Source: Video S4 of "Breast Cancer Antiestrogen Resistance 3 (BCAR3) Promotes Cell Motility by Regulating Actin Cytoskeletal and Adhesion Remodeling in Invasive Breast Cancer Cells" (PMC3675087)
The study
The authors lower or raise the level of BCAR3 in cultured human breast cancer cell lines and examine cell edges, movement, the actin cytoskeleton, adhesions and the activity of Rho-family GTPases.

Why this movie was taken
MCF-7 cells normally express little BCAR3. This line carries Myc-tagged BCAR3 under a tetracycline-regulated (Tet-off) promoter, so it is overexpressed when doxycycline is left out. This movie shows the overexpressing condition; a companion movie, Video S3, shows cells with endogenous BCAR3. Cells were plated on fibronectin (10 µg/ml) overnight, then filmed live at 37°C by differential interference contrast (DIC) with a 20× objective. There is one grey panel, with no fluorescent marker; the shading comes from the optics. Frames were taken every 30 s for a stated 1 hour. The file has about 139 distinct frames, more than that implies, so exact timing is unsure. No clock or scale bar is visible.

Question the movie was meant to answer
How do the edges and positions of MCF-7 cells overexpressing BCAR3 behave over about an hour, for comparison with cells that have only endogenous BCAR3?

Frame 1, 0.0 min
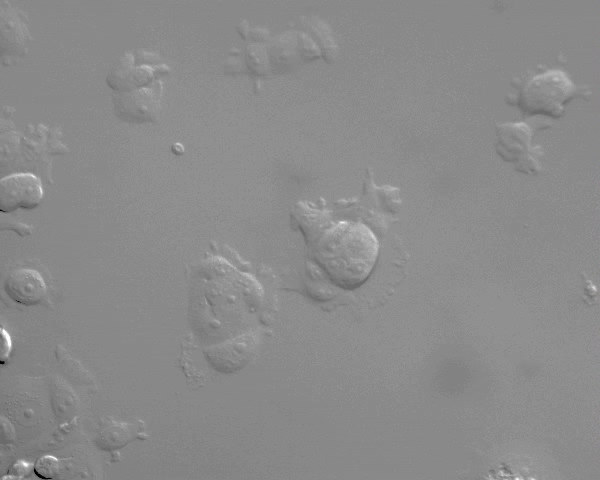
These are MCF-7 breast cancer cells, an epithelial line that tends to stay in small cohesive groups, attached to fibronectin through integrins. At a cell's margin, Rac-driven, Arp2/3-branched actin pushes out a thin lamellipodium; new adhesions hold it down, and where they fail the sheet lifts and folds back as a ruffle. Myosin contraction, usually linked to RhoA, pulls the edge in and releases old adhesions. BCAR3 binds the adhesion scaffold p130Cas and, in other work, promotes Src-Cas signalling, which can activate Rac through Crk and DOCK180. The experiment asks whether excess BCAR3 makes edges more active, and whether that activity moves the cells.

After a night on fibronectin, most cells are spread, singly or in small clusters, with much free substrate around them. Their margins are irregular: the central group has a thick, folded protrusion on one side and a broad, very thin lamella with a scalloped rim on the other, and its neighbour has ridges along its outer edge. These look like ruffles, though one frame cannot separate active ruffling from retraction. Protrusions point several ways, so few cells have one clear front. The tall, smooth cell in the central group is rounded, perhaps poorly spread or entering mitosis. Thin processes may be filopodia or retraction fibres.

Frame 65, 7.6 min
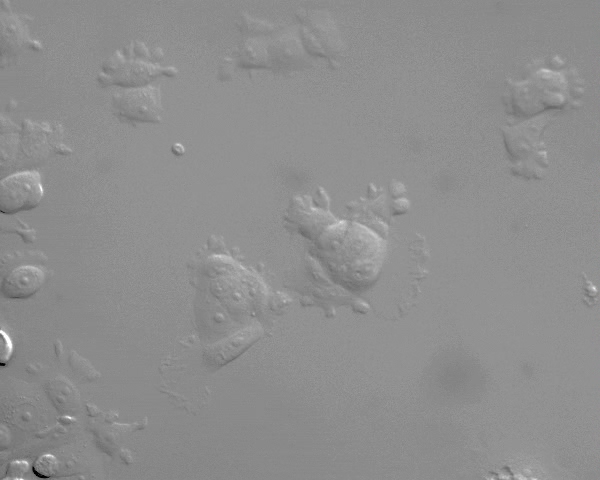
The cells are remodelling nearly all their margins at once, and their bodies barely move. The central group's thin lamella advances: its ruffled rim lies farther from the cell bodies, so actin assembly there is outpacing retraction. A second lamella fans out from the base of the neighbouring cluster as the cell above it flattens into a band. The ruffled look of these advancing rims suggests Rac- and Arp2/3-driven sheets whose tips lift where adhesions fail to hold.

Elsewhere the margins form thick fingers and rounded knobs, as around the upper cell of the far pair. These may be folded ruffles or pressure-driven blebs; DIC cannot settle which. The central group loses its thin spike within about four minutes, and the neighbour pushes a lobe toward that group. With protrusions pointing in opposing directions, traction probably largely cancels.

The tall cell now looks lower, with nucleolus-like bodies visible, which favours incomplete spreading over mitotic entry. Whether excess BCAR3 causes this activity needs the companion movie.

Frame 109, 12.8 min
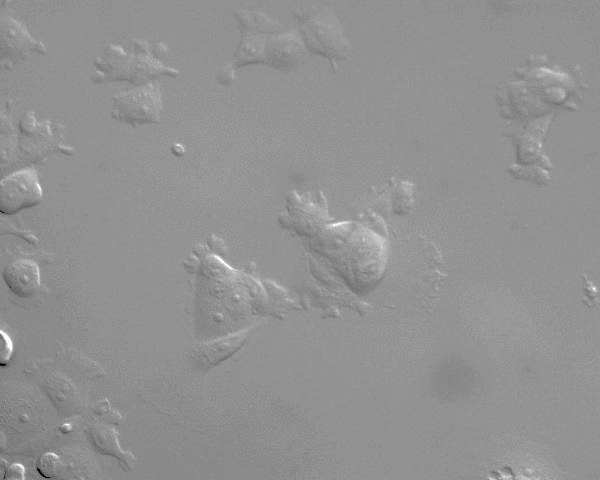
Protrusion and contraction now run side by side at different margins, reshaping cells whose bodies mostly stay almost in place. The central group's lamella keeps advancing, its ruffled rim still farther out. The neighbouring cluster's lower lamella loses its ruffles while its outer rim moves steadily outward and smooths to a fine, faint line, so it has probably flattened onto the fibronectin. The nucleus of the lowest cell begins to shift the same way from about 10 min, well behind that rim. The cluster's lobe lengthens until it meets or nearly meets the central group.

Elsewhere myosin pulling probably dominates. The lower cell of the far pair narrows from a fan to a column while its knobbed foot holds, and the top group's edge draws into smooth arcs between anchored corners. Near the crowded corner, one cell holds a long process until about 11 min, then loses it within roughly a minute, as if its tip adhesion gave way under tension. The cell gathers up without travelling far, so detachment here brings little net migration.

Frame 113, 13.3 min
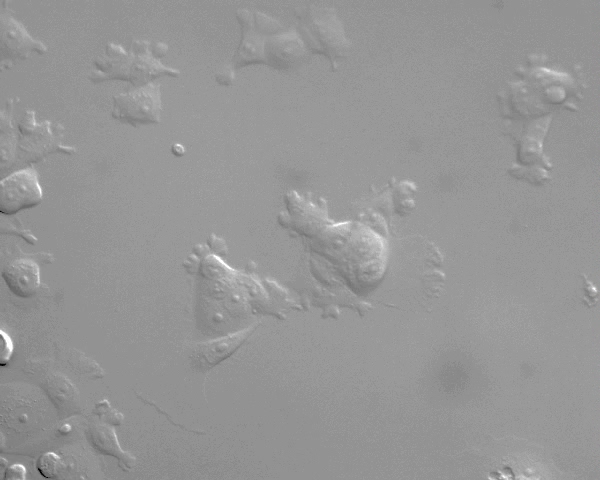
Over this half minute the cells hold their positions and overall shapes, so the main gain is a clearer view of how far their thin sheets reach. A fine, wavy ridge, only hinted at before, now stands out well beyond the neighbouring cluster's lowest cell, running roughly across the direction in which its lamella spread. It lies where that lamella's rim has been advancing since about 7 min and continues the earlier rim without a jump, so it is very probably the lamella's front, with the flat sheet between it and the cell body still nearly invisible.

The ridge need not be newly built: the fine fibre under the same cell and the folds along the central group's rim sharpen too, which suggests a small focus shift toward the substrate. Actin has driven this sheet about a cell's length ahead of the body, whose nucleus has only begun to shift the same way. Protrusion here runs well ahead of any migration.

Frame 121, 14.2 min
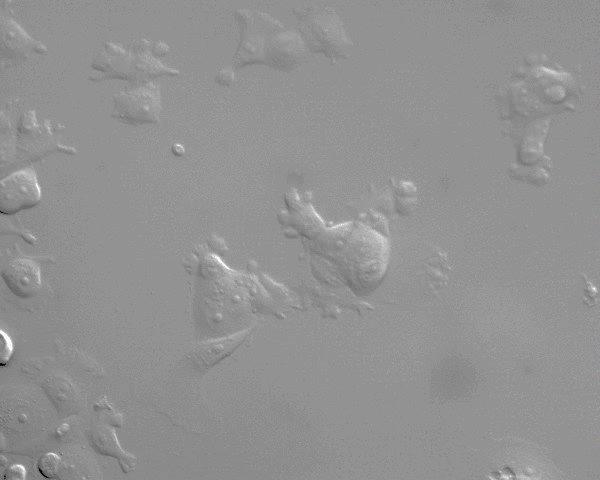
The central group draws in one flank of its thick protrusion, while the cell bodies stay put. The fingers on the side facing the group's notch are gone, leaving a narrower arm with a smooth, inward-curving edge, while knobs persist at its tip. Loss of adhesions along that flank, followed by myosin pulling on cortical actin, would produce this shape, with the tip still anchored. The top group's pointed process also shortens, so retraction is not confined to one cell.

The fingers start to shrink by 13.6 min, and most of the flank is drawn in by about 14.1 min. Neighbouring cells scarcely change in that step, so this looks like a genuinely quick retraction, completed within about a minute. Focus softens across the field at the same time, so the fading of the ridge beyond the neighbouring cluster is not evidence that its lamella withdrew; the visible part stays in line.

The central group's far rim breaks into patchy folds slightly farther out, suggesting that its lamella still extends while the opposite arm contracts.

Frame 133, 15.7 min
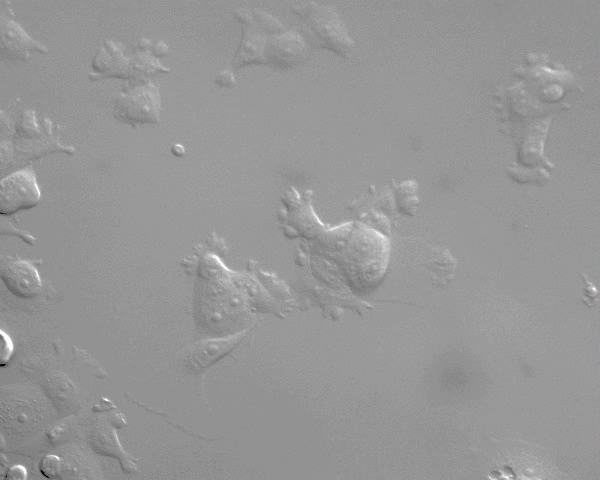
The cells keep exchanging one small protrusion for another, and most of their bodies do not move. The central group's far rim lies slightly farther out, with a faint edge now linking it back toward the tall cell. This supports one continuous, nearly flat lamella still gaining ground by actin assembly. A knob stands out on the flank below the contracted arm, perhaps a bleb or folded ruffle. Meanwhile the far pair's upper cell draws in its outer margin, leaving thin spikes that look like retraction fibres, and the upper cell of the pair beside the top group shortens its side process, probably by myosin pulling.

Some of this becomes clear only in the last step, as focus sharpens toward the substrate, so rates are unreliable. The same refocusing shows the ridge beyond the neighbouring cluster as a longer, beaded line reaching near the crowded corner. The line has again moved a little farther from its cell, in the direction it has held since about 7 min, while that cell's nucleus slips the same way. Both fit the front of a lamella that is still advancing.

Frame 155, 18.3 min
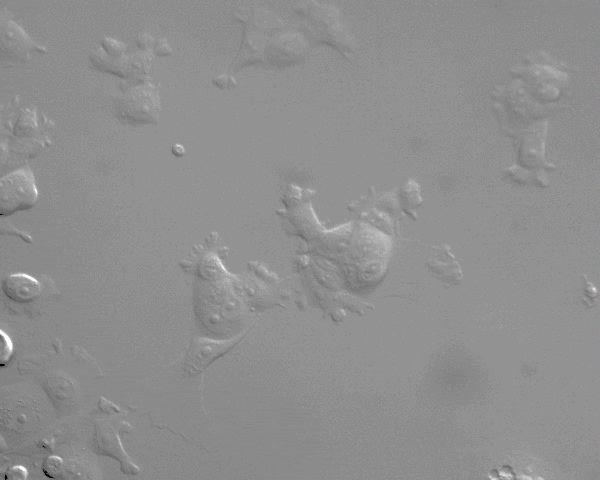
The cells keep trading protrusions for retractions, but contraction is now clearest in the cells at the sparse margin of the field. One cell above the crowded corner pulls its teardrop body into a compact oval, mostly within the first minute or so, while a thin sheet still surrounds it. Cortical myosin has probably drawn in the thick cytoplasm without releasing all the lamella from the fibronectin. The cell two above it loses its long side process only in the last step, which also brings a shift in focus and brightness, so its retraction speed is uncertain.

Beside the top group, one cell's ruffled margin becomes large smooth knobs, favouring blebs there. The neighbouring cluster's lobe thins back from the central group, whose far rim gains little ground and folds.

The beaded line in front of the neighbouring cluster's lowest cell advances again, still at a steady pace, until its near end lies close to the crowded corner. The cell's nucleus follows more slowly. This is how an adherent lamella front should behave when actin assembly outpaces the movement of the body.

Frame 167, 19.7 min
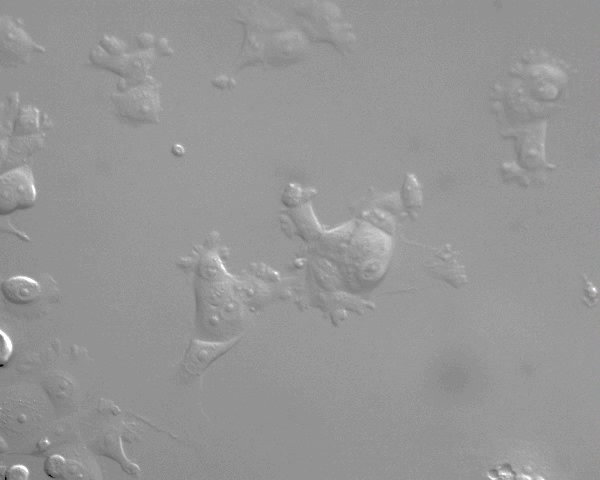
The cells are still turning over their margins with little movement of most bodies, and the neighbouring cluster's lobe now reverses its recent retreat. It re-extends until its knobbed tip meets or nearly meets the central group. Renewed actin assembly probably drives this, but the frames do not show whether a stable junction forms. Meanwhile that cluster's lowest cell draws in its pointed side slightly, and the top group's tapered process ends in rounded knobs, which could be blebs or folded ruffles.

The central group's far rim lies a little farther out and looks more beaded, with thin edges still running back to the tall cell, so its flat lamella persists despite the folding. Much of this appears in the final step, with another focus shift, so rates are unsafe.

The lowest cell's lamella front, seen as the beaded line, has advanced until its near end seems to meet a cell of the crowded corner whose margin is freshly ruffled. The two cells may now touch or overlap, but DIC cannot show which edge lies on top or whether the contact is adhesive.

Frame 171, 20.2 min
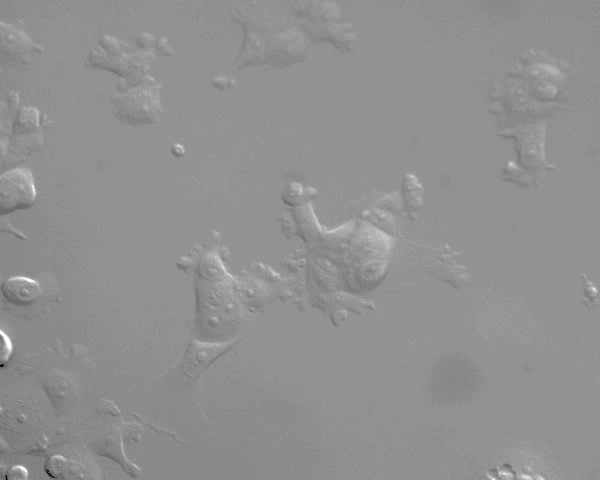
The central group answers the neighbour's lobe with new edge activity of its own. On the flank facing that lobe, the single compact knob gives way to a fringe of small folds and short fingers spreading into the gap. This favours a folded ruffle over a bleb there, probably built by branched actin that has not yet adhered firmly to the fibronectin. The two cells now meet or overlap along more of their margins, but DIC cannot show whether cadherin junctions form. The arm above and the smooth edge of the notch hold their shape, so this burst is local and the bodies stay put.

In the far pair, the lower cell's knobbed foot gathers into a thicker fold. The central group's far rim fades with another focus shift, so its apparent softening is not evidence of retraction.

The front of the lowest cell's lamella makes another small advance beside the crowded corner. Meeting that cell's margin has therefore not yet stopped actin assembly along the rest of the front.

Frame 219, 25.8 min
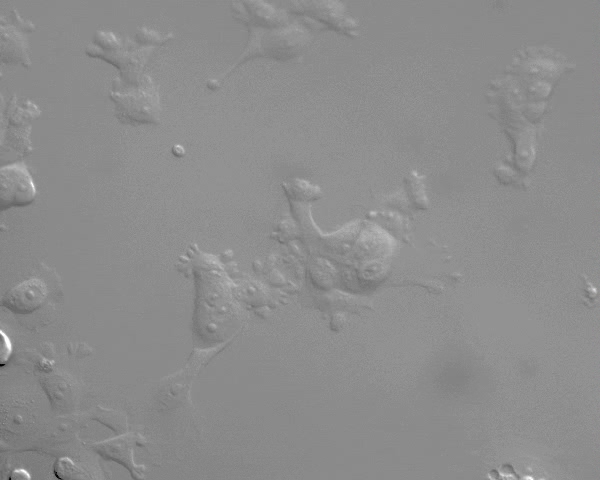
The neighbouring cluster's lowest cell now catches up with its lamella. Over the interval, its nucleus travels steadily away from the cell above, by more than a nuclear length and about twice as fast as before, as its body flattens into the sheet ahead. The link behind it narrows and stretches without breaking, suggesting that traction at the front outweighs cell-cell adhesion or a trailing hold. The lamella front keeps advancing to about 24 min, then becomes too faint to follow beside the crowded corner. The top group's bodies also begin to shift away from their anchored process, which thins to a tether.

The central group does the opposite. Its far lamella, by now a narrow fan, keeps its ruffled rim until about 23 min, then draws back within two to three minutes to a thin, knob-tipped strand and a row of specks. The rim's adhesions probably failed under myosin tension, leaving retraction fibres, so several minutes of protrusion yielded no lasting advance.

The oval cell above the crowded corner flattens again and widens its surrounding sheet, reversing its earlier contraction.

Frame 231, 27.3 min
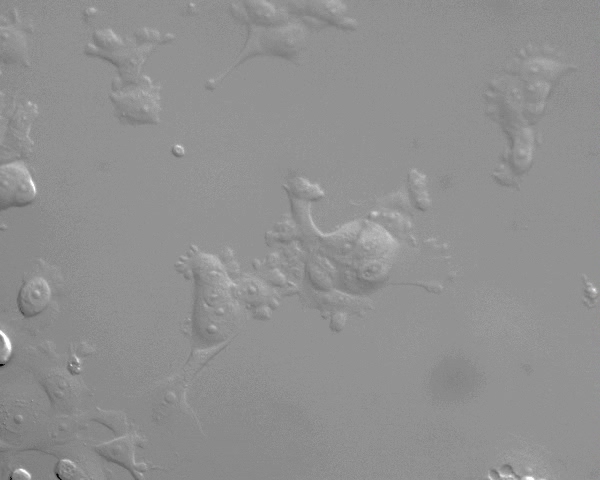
The oval cell above the crowded corner lets go at its rear. Its tapered tail disappears by 26.3 min, then the body stays compact and turns more upright, with its nucleus only slightly nearer the surrounding sheet. Adhesion release under myosin tension would explain this quick shortening. The thin sheet persists, so the cell's flattening, noted earlier, was brief but its spreading was not wholly lost.

The neighbouring cluster's lowest cell keeps moving away: its nucleus shifts farther from the cell above while the narrow link still holds. A fine side process becomes longer or clearer, perhaps a retraction fibre.

The central group's far margin shows a faint beaded rim again, joined to the knob-tipped strand. Either actin is rebuilding the sheet or a flat remnant survived between the specks. Knobs also enlarge on its flank facing the neighbour, while small new ones appear along the neighbour's smooth side in the last step, perhaps blebs or ruffles.

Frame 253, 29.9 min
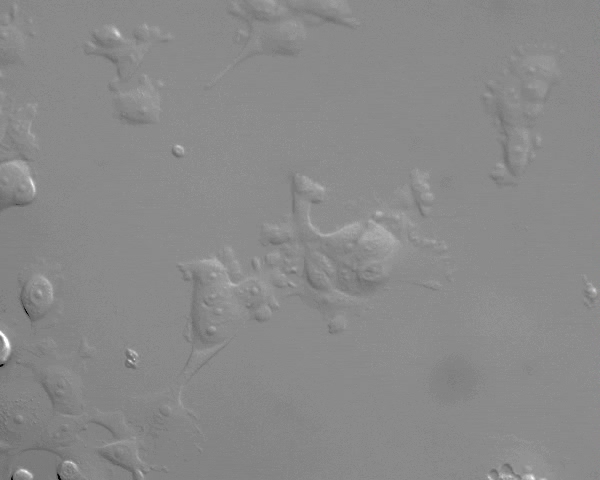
Contraction is smoothing several active margins while one cell keeps migrating. The neighbouring cluster's upper cell steadily takes in its fringe of knobs, leaving a nearly straight edge stretched to a pointed corner. Myosin tension in the cortex, held by adhesion at that corner, probably explains this shape. The far pair's upper cell also loses its side spike, and the terminal knob on the top group's tether shrinks.

The cluster's lowest cell still carries its nucleus away from the cell above, and the thinning link remains unbroken. The central group's far rim gathers into a more continuous row of folds by about 29 min, favouring renewed ruffling over mere persistence of a remnant.

The oval cell's rear tapers again while its nucleus hardly moves, so its earlier tail loss was not a lasting release. The granular clump leaving the crowded corner looks like loose cell debris carried by fluid, so its travel should not count as migration.

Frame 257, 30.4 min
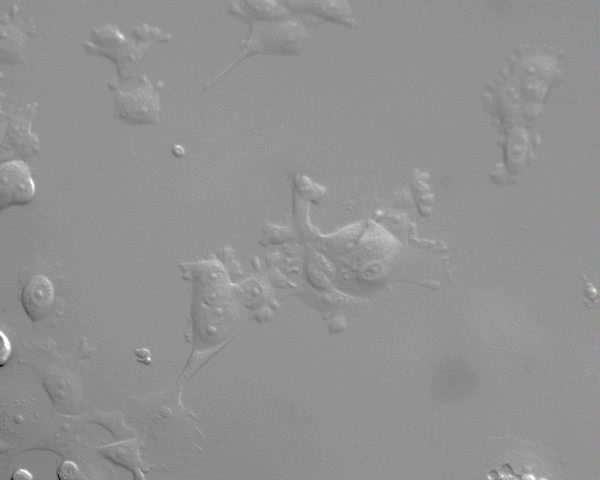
The cells largely hold their positions and attachments over this half minute, while their margins keep making small adjustments. The lowest cell of the neighbouring cluster makes no clear further advance. Its narrow link to the cell above persists, so the connection bears whatever tension its migration has created. The straight edge and pointed corner of the upper cell also remain, as expected if adhesion there still resists cortical contraction.

On the neighbour's lobe, the broad terminal knob now looks like several smaller knobs, and the far pair's lower foot looks flatter. Local ruffle folding or bleb turnover could explain both, but they appear mainly with a focus shift at 30.2 min, so neither gives a reliable rate. The same shift sharpens the central group's far rim and strand. Their continued presence shows that some thin membrane remains there, but the clearer ridge is not evidence of new actin assembly.

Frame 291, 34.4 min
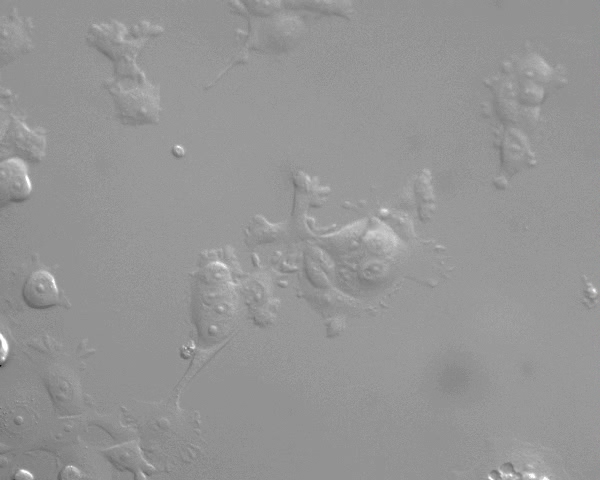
An anchor gives way in the neighbouring cluster. Its upper cell starts to draw in the broad, pointed corner at about 31 min; by 32 min the top is rounded with only a small spike left, and the spike goes over the next two minutes as knobs crowd the top. This supports the earlier view that adhesion there resisted cortical tension. The knobs could be blebs or small ruffles.

The cluster's lowest cell moves on more slowly: its nucleus lies farther from the cell above, and the narrow link still holds. Its leading side now abuts cells of the crowded corner, while short folds line the side away from them, where actin is probably rebuilding a ruffled edge. The drifting clump stops against the link, which fits loose debris that has stuck.

The central group trades edges again. Its side lobe lengthens and forks and the arm tip sprouts fingers, while the folds toward the neighbour and the far rim break into isolated specks, probably as thin membrane retracts. The oval cell loses its rear taper and forms a point on another side with its nucleus almost in place, so its polarity is not stable.

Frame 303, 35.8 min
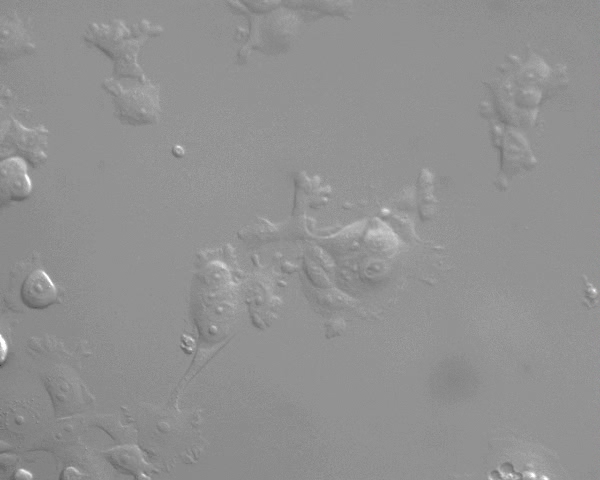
A long-held anchor fails in the top group. Its thin tether is still stretched out at 34.4 min but gone by 34.9 min, leaving a short stub with a rounded end while the cell body hardly moves. Such quick loss fits the tip adhesion letting go and the tether recoiling under stored tension, perhaps after the terminal knob shrank earlier. The released membrane probably gathers into the stub.

The oval cell shortens its new side point, mostly in the last step, and its body becomes more triangular around a nearly stationary nucleus. This is another brief polarity that produces no travel, though a focus change makes its speed uncertain.

The central group's side lobe loses its fork and narrows into a slightly longer taper, while some folds facing the neighbour disappear, so protrusion and withdrawal again coexist. Fading specks at its far rim may reflect focus. The neighbouring cluster's lowest cell makes little clear advance, and its narrow link remains unbroken.

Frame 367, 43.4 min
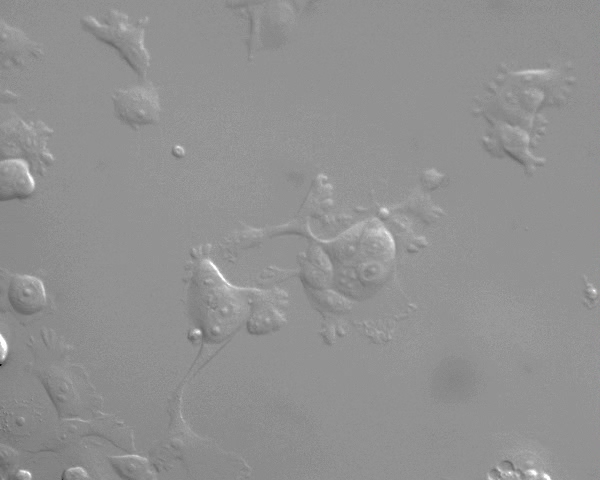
The neighbouring cluster's lowest cell changes direction. Having abutted the crowded corner, its nucleus stalls and then turns away from about 37 min, toward the side that carried the ruffles, where a broad, smooth lamella now spreads. Its border with the corner cells opens at about 41 min. In other cells, collision can stop movement toward the neighbour (PMC4761371); that may have happened here, though a chance change of polarity would look the same. The link to the cell above thins to fine strands but holds, which looks more like a trailing tail under load.

Other cells part too. The upper cell of the pair beside the top group gathers into a slanting rod, and its broad contact with its partner narrows to a strand by about 42 min. The top group keeps shifting away. The oval cell's nucleus drifts about a quarter of a cell width back toward its thin sheet.

Elsewhere tension gathers margins into taut arcs: the far pair's upper cell forms a straight, thick edge by 38.3 min, and the neighbouring cluster's upper cell a smooth concave one from about 40 min, both beside knobbed fringes. The central group loses fine strands at its far side but builds a beaded rim below from about 36 min, reaching farthest near 41 min. Its side lobe narrows to a stalk with a ruffled tip.

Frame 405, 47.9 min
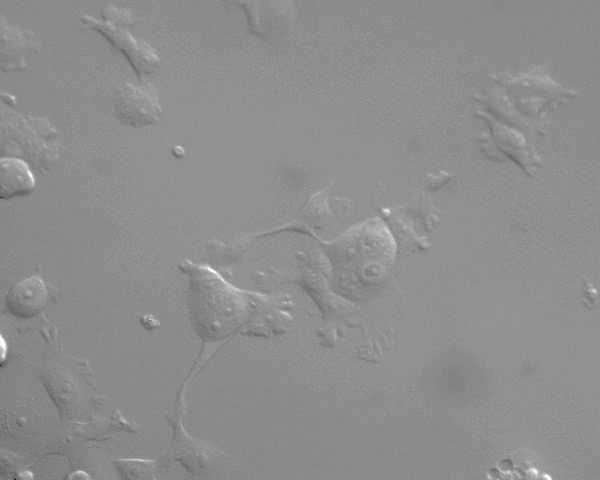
The cells relax some of their taut edges into new protrusions, while the neighbouring cluster's lowest cell keeps travelling. Its nucleus moves farther from the cell above, and its narrow link still holds, as expected of a loaded tail behind a front with stronger traction.

In the far pair, the upper cell's straight, thick edge fades by about 47 min and an irregular margin advances past it. Local tension has probably dropped, letting branched actin push again. The cluster's upper cell keeps its concave edge, but its top fringe dwindles and its side lobe turns rounded knobs into fingers.

The central group's arm smooths from a knobby projection into a flatter sheet, and its deep notch opens into a shallow arc. At its far side, the beaded rim extends fingers outward while its side connection thins away.

The oval cell rounds without nuclear travel, so its earlier drift has paused. The clump on the link leaves by 44.9 min and drifts off, so it was only loosely attached.

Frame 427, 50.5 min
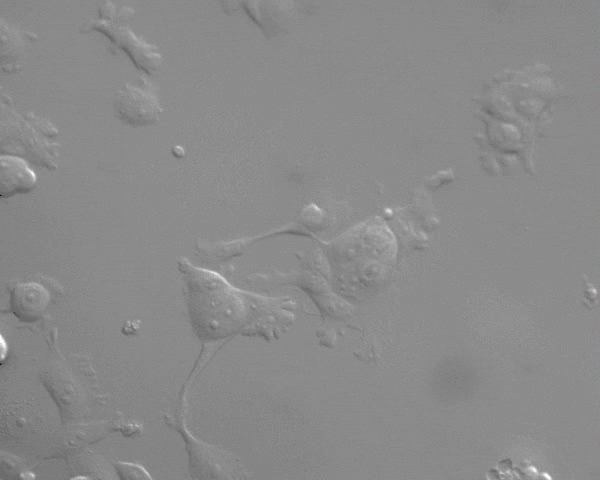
The cells are now releasing several elongated edges and gathering that membrane into compact forms. In the far pair, the lower cell loses its straight, taut side and pointed foot from about 49 min; its body rounds while short fingers spread where the point was. Lower adhesion-anchored tension would let actin push out again there, as it did earlier in its partner. The central group's arm pulls its spiky sheet into a tall, rounded knob, mostly after 49.7 min, probably because its adhesions let go and cortical myosin drew the membrane in. The knob sits where the arm joins the thin stalk of the side lobe.

The neighbouring cluster's upper cell holds its concave edge as its side lobe fans into separate fingers. Below it, the lowest cell draws in the rear of its body and tapers more finely into the unbroken link, consistent with continued forward travel.

The oval cell's nucleus shifts slightly toward its thin sheet, too little to call sustained migration. Focus softens from 50.0 min, so the fading folds below the central group may not have retracted.

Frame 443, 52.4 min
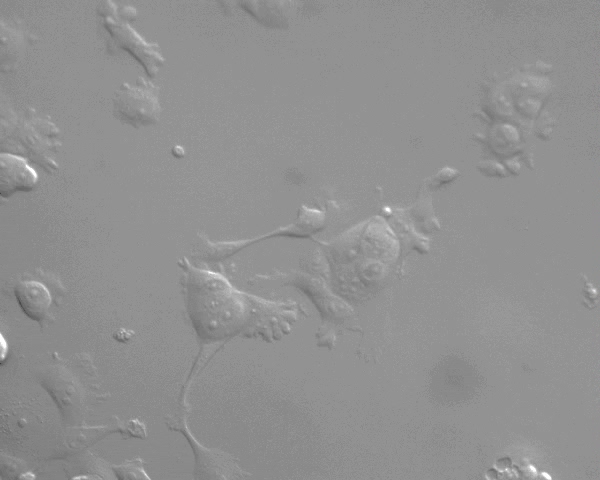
Contraction reshapes the oval cell above the crowded corner faster than it moves it. Its side away from the thin sheet pulls in within the first step, and the body goes from round to a narrow oval with a short tail. The nucleus shifts only slightly toward the sheet, which persists. This fits myosin tightening the rear cortex while some adhesions hold, a renewed polarity but not yet sustained travel.

In the far pair, the lower cell's fingers shorten into broad, rounded knobs, and another knob appears on the pair's outer side. These could be blebs or ruffles folding back where adhesions failed. The central group's side lobe firms into a narrow stalk with a compact foot, and the recently rounded knob of its arm puts out fine folds, so actin is probably pushing there again.

The neighbouring cluster's lowest cell draws its shoulder farther along the unbroken link. Below the oval cell, a flat cell steadily shortens a slender process over about two minutes until only a small knob is left, probably as its tip adhesion gives way.

